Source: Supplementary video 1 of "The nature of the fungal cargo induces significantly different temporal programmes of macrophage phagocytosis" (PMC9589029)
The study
The authors put thioglycollate-elicited peritoneal macrophages from C57BL/6 mice together with one of several fungi, at one fungal cell per macrophage, and film them live to compare the stages of phagocytosis between fungal species.

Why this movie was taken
It is one of six representative movies of fungus-macrophage interactions. The caption does not name the fungus; the round budding yeast and the file order suggest live Saccharomyces cerevisiae, but Candida glabrata or Cryptococcus neoformans cannot be excluded. Three panels, left to right: LysoTracker Red (orange-red; marks acidic compartments), transmitted light, and the two merged. Single-plane spinning-disk images; the methods give one frame every 2 min, and the printed clock (read as h:min:s) runs from 0 to about 3 h. In the paper, imaging starts about 30 min after fungi and macrophages are combined. The scale bar length is not stated.

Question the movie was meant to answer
How do the macrophages and the fungal cells interact over time, and does the LysoTracker signal around any fungal cells change, and when?

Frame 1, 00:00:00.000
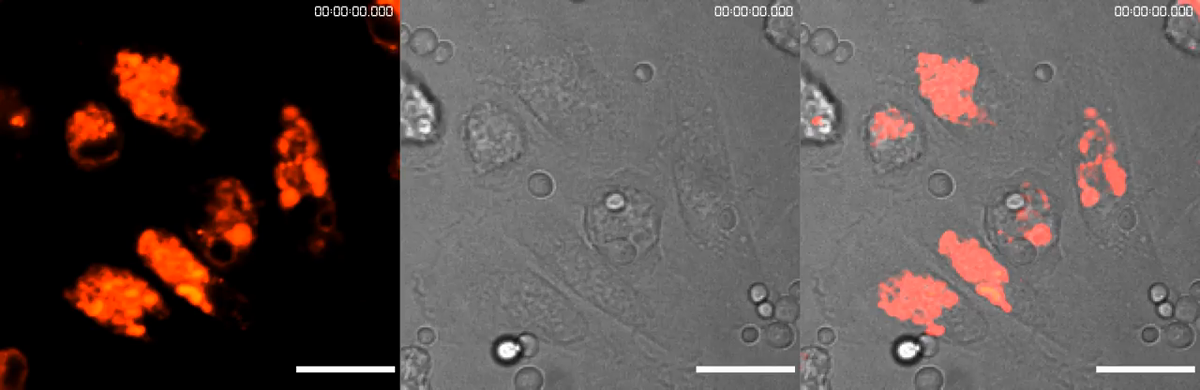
These are mouse peritoneal macrophages, phagocytes whose receptors for fungal wall sugars (from other work, Dectin-1 for β-glucan, mannose receptors and CR3) trigger actin-driven engulfment of yeast. The new phagosome normally then matures: it acquires proton-pumping V-ATPase and fuses with late endosomes and lysosomes, becoming acidic and degradative. LysoTracker is a weak base trapped where pH is low, so a ring of dye around a yeast reports an acidified compartment or lysosomes packed against it. The experiment asks which yeasts are taken up, and when such rings appear, strengthen or fade.

Because imaging began about 30 min after mixing, uptake is already under way. The rounded central macrophage holds a yeast whose dark body is outlined by a faint LysoTracker rim, beside a large, much brighter acidic compartment; the elongated macrophage nearby has a similar weak ring at its lower end. These phagosomes have probably begun acidifying but accumulate far less dye than the lysosomes, which crowd densely in most macrophages. The dark, rimmed area in the small rounded macrophage lacks a clear yeast outline and could be its nucleus. A refractile body over the central macrophage has no ring and may be only attached. Many other yeasts, some budded or clustered, remain free and unstained.

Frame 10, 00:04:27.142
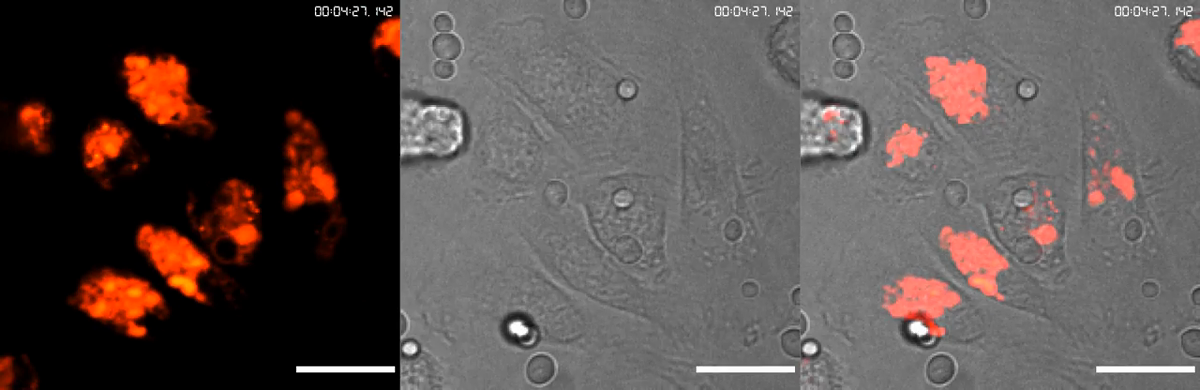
The macrophages are remodelling their edges faster than their phagosomes are maturing. The central macrophage loses its round outline, becoming angular by 2 min and then stretching out along a tapered margin. The small rounded macrophage also seems to flatten, though focus may add to its fading outline. The thick cell at the edge of the field pushes a pointed, then blunt, protrusion inward, and LysoTracker-positive vesicles come into view within it. Actin assembly at the cortex probably drives this spreading and probing, but no new uptake is visible.

The yeasts in the central and elongated macrophages keep their faint LysoTracker rims, with no clear brightening, and the large acidic compartment beside the central one stays separate. In the small macrophage the rim around the dark area breaks up, again with no yeast outline there, which favours a nucleus over a phagosome. The refractile body remains unringed, and loose yeasts drift past unstained.

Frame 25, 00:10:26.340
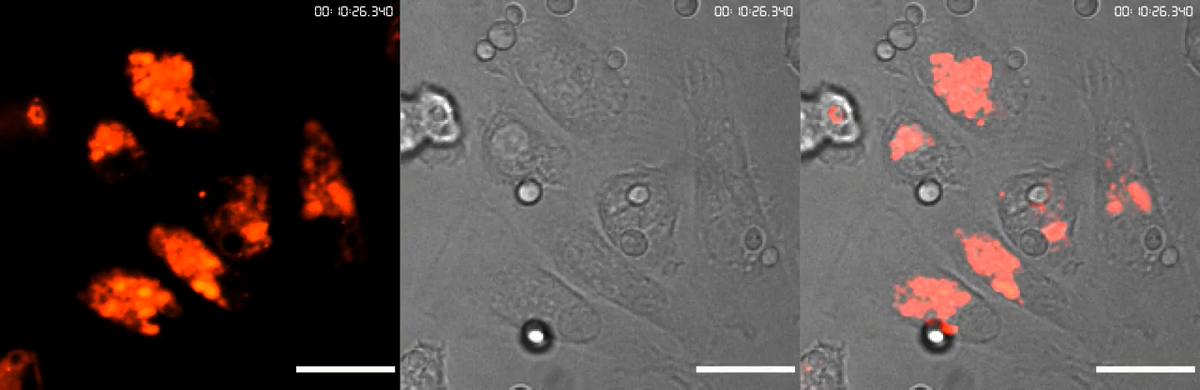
The phagosomes still show no clear gain in acidity, while the macrophages keep remodelling and meeting more yeasts. The central macrophage pulls back toward a compact outline; its yeast keeps a faint LysoTracker rim, and the large acidic compartment stays pressed against it without visibly merging. Small acidic vesicles move around in the cell, and transport or docking alone need not mean fusion.

A free yeast settles beside the lower end of the elongated macrophage, next to the weakly ringed yeast, and another reaches the edge of the spreading small macrophage. Neither gains a ring, so drift or surface attachment fits better than completed uptake.

The thick macrophage withdraws its protrusion, and its LysoTracker signal narrows to a small ring, possibly an acidified phagosome but without a clear yeast. In the small macrophage a large round body, possibly the nucleus, overlaps the lysosomes rather than the dark area, so my earlier nuclear reading of that area is less secure.

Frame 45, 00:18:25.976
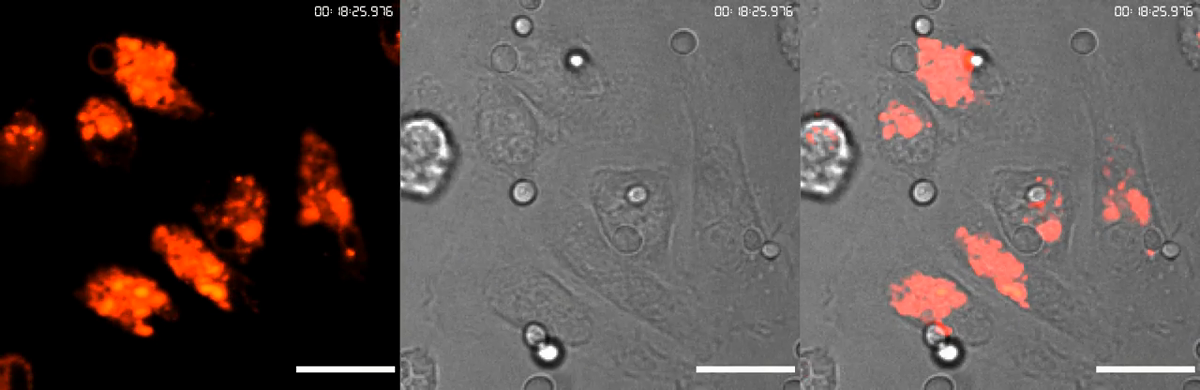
The upper macrophage appears to engulf a yeast and begin acidifying its phagosome, the first capture this movie shows directly. The large yeast of a drifting cluster is still outside with a companion on each side at 14 min. By 16 min it lies flat in the cell's plane, parted from its companions, with rough texture around it that is probably ruffling membrane, and it has no ring. By 18 min a complete, thin LysoTracker ring surrounds it. The ring is far weaker than the neighbouring lysosomes, which fits early proton pumping with little lysosomal fusion. Its former companions and other loose yeasts stay unstained, so dye on the yeast wall is unlikely.

In the elongated macrophage, acidic signal extends toward its weakly ringed yeast, and a bright spot comes to lie against the yeast by 18 min. This is probably lysosomal delivery, though docking need not mean fusion. The free yeast beside it is lost from view and one is there again at the end, which favours loose contact over uptake. The central yeast's rim stays faint.

The thick macrophage rounds up, and its earlier small ring gives way to scattered acidic vesicles, so my phagosome suggestion there is weaker.

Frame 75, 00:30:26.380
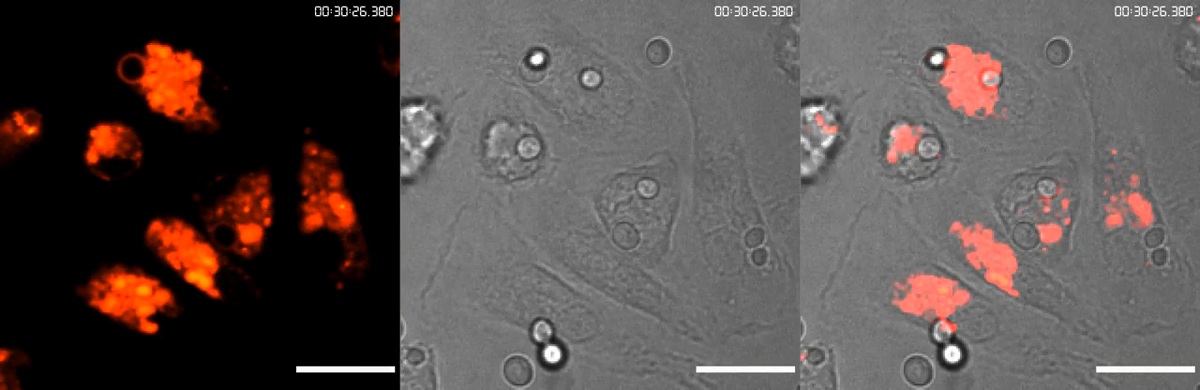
The small macrophage captures, engulfs and begins acidifying a yeast within a few minutes, the second such sequence after the upper cell's. A free yeast touches its margin at 20 min and lies within its outline by 22 min, where it displaces the lysosomes into a notch. By 24 min a complete LysoTracker ring surrounds it. Such speed suggests rapid V-ATPase delivery or lysosomes fusing at the new phagosome; in mouse bone-marrow macrophages most fungal phagosomes are also LysoTracker-positive within 10 min of engulfment (PMC6687134). The ring dims by 28 min and is hard to trace at 30 min, but the yeast looks more refractile, so movement out of the focal plane could explain this without loss of acidity. The cell rounds up meanwhile.

The upper macrophage's ring brightens by about 20 min and persists, which strengthens the acidified-phagosome reading. A refractile yeast rests against it, and a smaller one settles over the lysosomes by 20 min and stays there; neither has a ring of its own.

In the central macrophage, a faint rim appears around the refractile yeast at 22–24 min, making my "only attached" reading less secure. The elongated macrophage's yeast stays weakly rimmed, and by 28 min a second, smaller yeast is pressed beside it.

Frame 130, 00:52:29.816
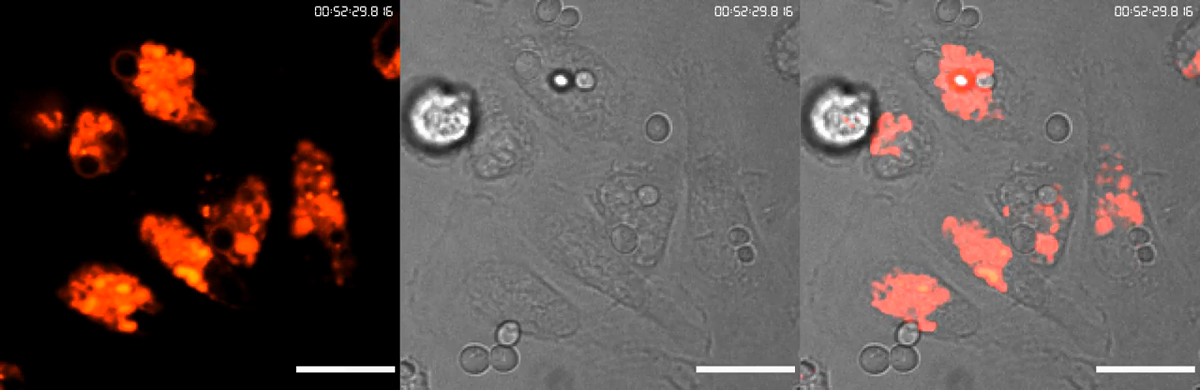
The small macrophage appears to hold its yeast in an acidified phagosome for at least half an hour. A complete LysoTracker ring is back at 32–34 min as the cell flattens, is lost while the yeast looks refractile from 36 to 40 min, returns at 42 min when the yeast drops back into the plane, is lost again from 44 to 50 min, then reappears at 52 min near the cell's lower margin as the cell spreads. The ring comes and goes with focus, so the earlier dimming was probably movement out of plane rather than loss of acidity. Its new position fits repositioning within the remodelling cell, perhaps along microtubules.

The upper macrophage's ring also persists, still much weaker than the lysosomes, except at 50 min, when it vanishes for one frame although the yeast's outline remains. It is back 2 min later, so a shift of that margin out of plane fits best, though a brief loss of acidity cannot be excluded. The refractile body beside it shifts inward over the lysosomes without gaining a ring, so it may be carried on the cell surface.

The central and elongated macrophages show no clear gain in acidity around their yeasts. The lowest macrophage keeps lysosomes against a touching yeast, but no ring forms, so contact there has not become visible uptake.

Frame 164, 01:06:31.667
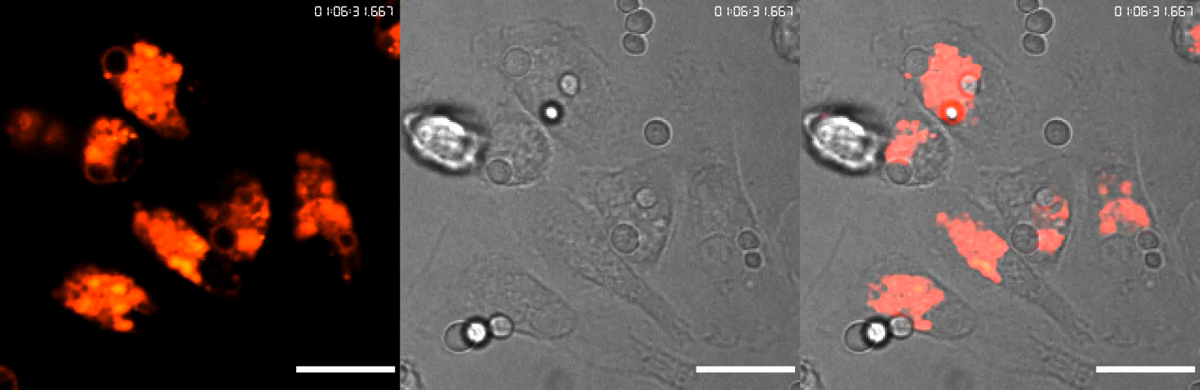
The small and upper macrophages hold their yeasts in stable, weakly acidic phagosomes. In the small cell, the LysoTracker ring blurs at 54 min as the yeast turns refractile, then stays traceable from 56 to 66 min, which strengthens the focus explanation. In the upper cell, small acidic vesicles appear against the ring at 56, 58 and 66 min without lasting brightening. They are probably docking late endosomes or lysosomes; brief or limited fusion is possible, but bulk merging is not visible.

In the elongated macrophage, lysosomes gather toward the lower end. The ring on the upper of its two neighbouring yeasts, weakly present since the start, stands out more strongly by 60–66 min, and the lower yeast shows a faint outline of its own at 60 min. This may be continued acidification, or signal from the lysosomes now lying closer. The central cell's second yeast also has a partial rim, supporting uptake.

The refractile body on the upper macrophage roams back and forth without a ring, consistent with loose surface attachment. The lowest macrophage's yeasts shift but remain unringed.

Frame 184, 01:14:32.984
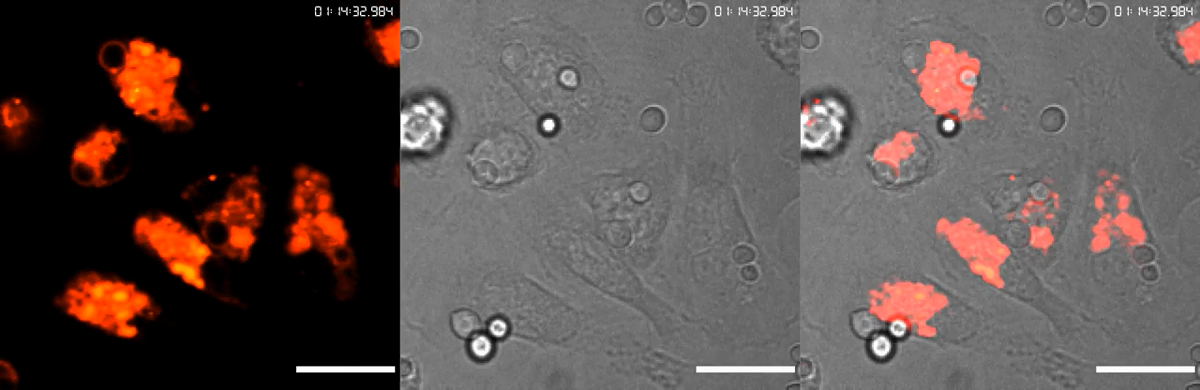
The small macrophage carries its yeast as stable cargo while the cell reshapes and moves. It stretches out as the thick neighbour withdraws, rounds up against that cell again at 12 min past the hour, then lies apart from it by 14 min. Throughout, the yeast keeps a weak LysoTracker ring capped by lysosomes. The lysosomes spread into finger-like extensions at 10 min and later compact, yet the ring does not clearly brighten. Rearrangement of the lysosomes, probably driven by cytoskeletal and shape changes, therefore does not bring visible bulk fusion.

The elongated macrophage now has a second, fainter ring around the lower of its two yeasts, clearest at 10–12 min, while the upper yeast's ring persists. The smaller yeast has lain beside the ringed one since about 28 min, so it has probably been taken up as well.

The upper macrophage's ring also persists, with an acidic vesicle against it at several times. The refractile body leaves that cell's lysosomal mass by 12 min without a ring, further supporting surface attachment. In the central macrophage, small acidic vesicles disperse toward the periphery while its large yeast stays faintly rimmed. The lowest macrophage's yeasts rearrange without ringing, so uptake is still not evident there.

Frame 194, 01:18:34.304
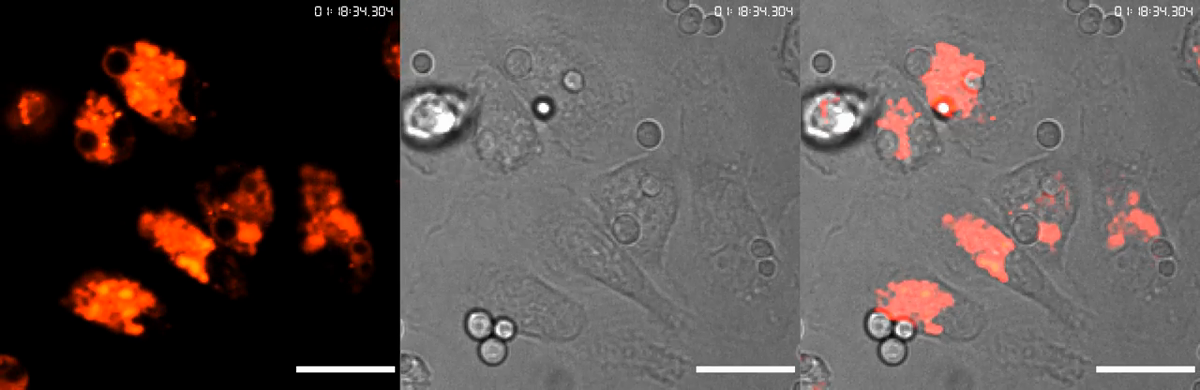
The small macrophage packs its lysosomes more closely around its yeast as it changes shape. The cell is rounded at 14 min, spreads into an angular form by 16 min, and by 18 min extends up between the thick cell and the upper macrophage. Its lysosomes go from a cap to a column along the yeast's inner side, and the LysoTracker ring looks thicker in places. Lysosomes pressed against the phagosome, or some fusing with it, could explain this, but the far side stays weak, so full merging is not evident. The column runs between the yeast and a larger, faintly outlined dark area, probably the nucleus, which may squeeze the lysosomes together.

The upper macrophage's ring persists. The refractile body returns to the edge of that cell's lysosomes without a ring, again suggesting loose attachment. The central yeast keeps its faint rim, and the elongated cell's small ring remains traceable beside gathering lysosomes. The lowest cell's clustered yeasts shift but stay unringed, so contact alone still brings no visible acidification.

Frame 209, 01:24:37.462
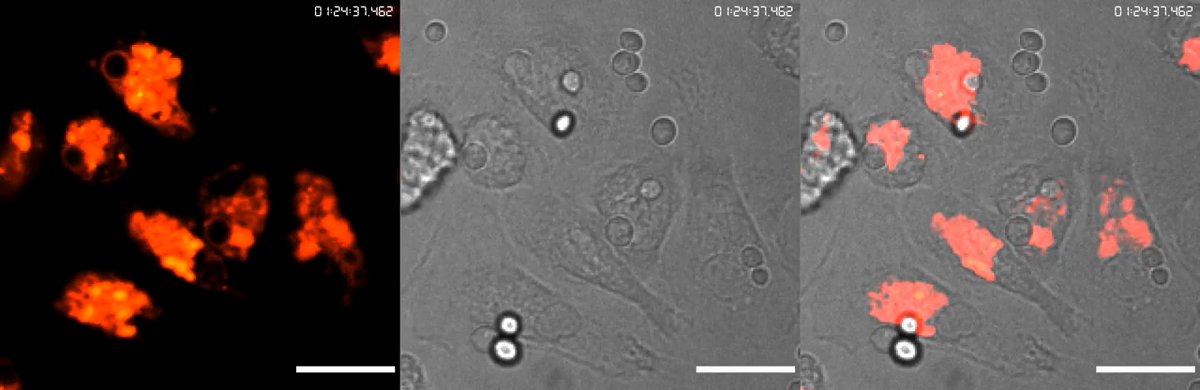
The small macrophage rounds up again without merging its lysosomes with the yeast phagosome. It is still stretched at 20 min, then compact by 22 min, and the lysosomal column gathers into a wedge between the yeast and the dark area I take to be the nucleus. The LysoTracker ring stays weak on the side facing the cell margin, so the thicker parts seen earlier were more likely lysosomes pressed against the phagosome than lasting fusion. By 24 min a few acidic vesicles lie on the far side of the dark area, probably redistributed as the cell changes shape. The thick neighbour becomes lobed, draws back, then spreads against this cell again.

At the lowest macrophage, one of the three clustered yeasts now lies as a faint outline at the cell margin while the other two stay refractile. It may have settled deeper or be entering the cell, but no ring forms, so uptake is unproven.

The upper cell's ring persists, as does the elongated cell's small ring. The central yeast's rim is easier to trace at 24 min, though focus could explain that.

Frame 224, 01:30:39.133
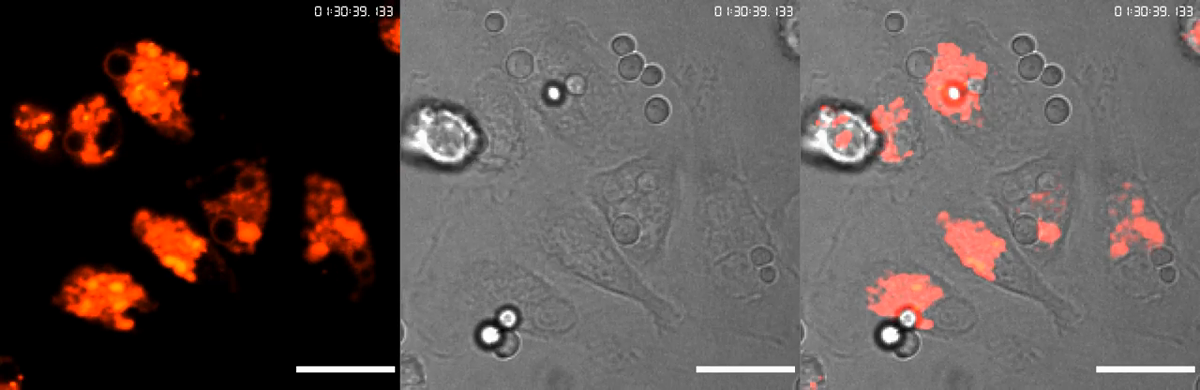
The small macrophage drapes its lysosomes around both its yeast phagosome and the dark area, probably the nucleus, as it spreads again. By 28 min the lysosomes form two lobes joined by a narrow bridge between these bodies, and a beaded row of acidic vesicles lines the nucleus's far side, becoming a more continuous arc by 30 min. Crowding by two stiff bodies in a flattening cell, with vesicle transport, probably explains this. The yeast's LysoTracker ring stays weak toward the margin, so bulk fusion is still not evident. The thick neighbour rounds up, then presses against this cell.

In the central macrophage, the second yeast loses its refractile look by 30 min as its rim becomes easier to trace, supporting an acidified phagosome coming into focus.

The upper cell's refractile body crosses the lysosomes by 28 min without a clear ring. At the lowest cell, the clustered yeasts rearrange and the faint one no longer lies at its earlier marginal position, which weakens my suggestion that it was entering. Other established rings persist.

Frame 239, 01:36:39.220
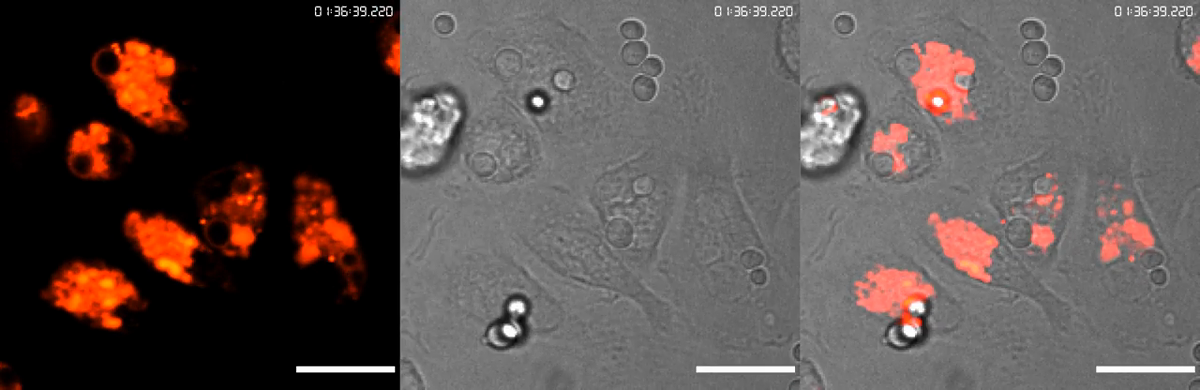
The small macrophage keeps its yeast phagosome intact and distinct from its lysosomes through another full shape cycle. As the thick neighbour pulls away by 32 min, this cell lengthens and its lysosomes form a column above and beside the yeast. It then shortens and is round by 36 min, with the lysosomes massed as a cap and a wedge between the yeast and the probable nucleus. The arc of acidic vesicles on the nucleus's far side thins and breaks up, so that spread was temporary. The yeast's LysoTracker ring stays weak toward the margin, again without visible bulk fusion. The thick cell extends a blunt lobe at 34 min and then draws it in.

In the central macrophage, acidic vesicles become more distinct and spread out, and one lies against the large yeast's faint rim at 36 min. This could be docking, but the rim does not brighten.

At the lowest macrophage, the clustered yeasts swing over a lysosomal lobe without gaining rings, so their overlap with acidic signal does not show uptake. The upper cell's ring persists.

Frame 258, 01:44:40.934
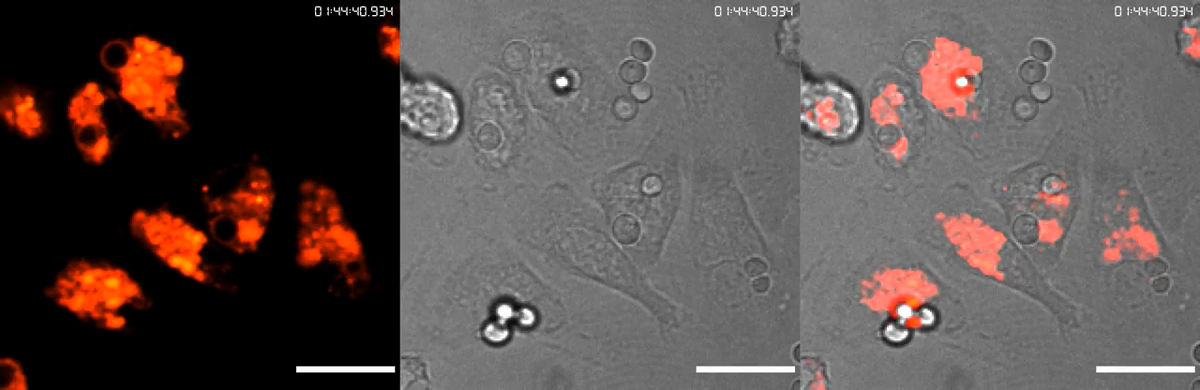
The small macrophage redistributes its lysosomes to both ends of its yeast as it lengthens again. The cell spreads into an angular shape by 38 min, rounds up by 40 min, then stretches out by 44 min. Its lysosomes change from a cap and wedge into a large mass above the yeast and a smaller one below, so the phagosome now sits between them. Cell narrowing and transport along microtubules probably drive this. The LysoTracker ring stays weak toward the margin, so close packing still has not become visible bulk fusion.

In the upper macrophage, a bright acidic vesicle lies against the phagosome at 40 min and another at 42 min, and the ring looks fuller by 44 min. Limited fusion could add dye, but one clearer frame could equally reflect focus.

The elongated cell's yeast pair keeps its rings, the upper one always the clearer, and the central cell's large yeast stays faintly rimmed. At the lowest macrophage, the clustered yeasts keep rearranging without rings, consistent with surface contact alone; one of them has a tiny projection, probably an emerging bud.

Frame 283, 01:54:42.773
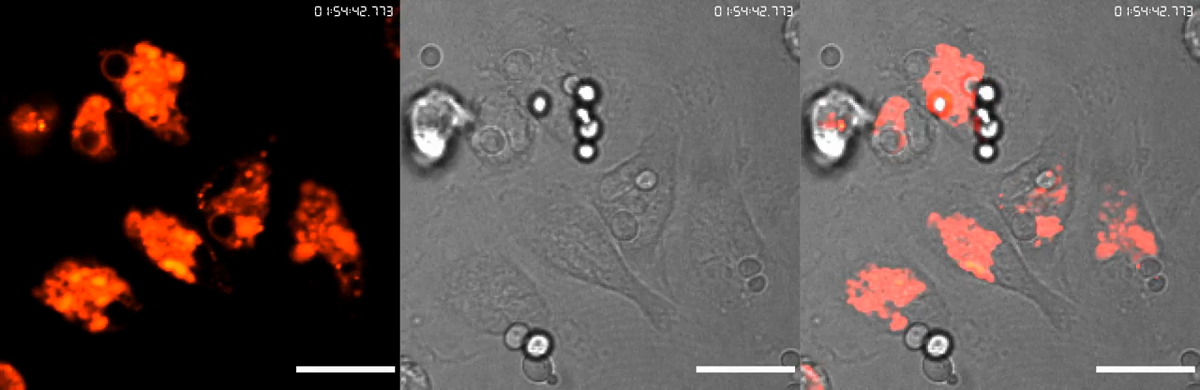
The small macrophage again gathers its lysosomes to one side of its yeast, showing that their two-ended arrangement was temporary. By 46 min they form a cap above the phagosome, whose weak LysoTracker ring lies toward the cell margin. The cell rounds up, and by 52 min acidic vesicles line the far side of the probable nucleus, but most are gone from there by 54 min as the lysosomes draw into a column. This reversible traffic, probably along microtubules, still brings no visible bulk fusion. The thick neighbour presses in, draws back, then points a protrusion toward this cell.

At the lowest macrophage, the clustered yeasts move off the lysosomal mass by 50 min and sit at its edge, strengthening surface contact over uptake. One of them bears a clear small bud by 54 min, so it is probably alive and growing there. A free chain swings against the upper macrophage, and another yeast rests over its lysosomes; none gains a ring. That cell's established ring persists without clear brightening.

In the central macrophage, acidic vesicles form a beaded arc near one margin by 54 min, away from the large yeast, whose rim stays faint.

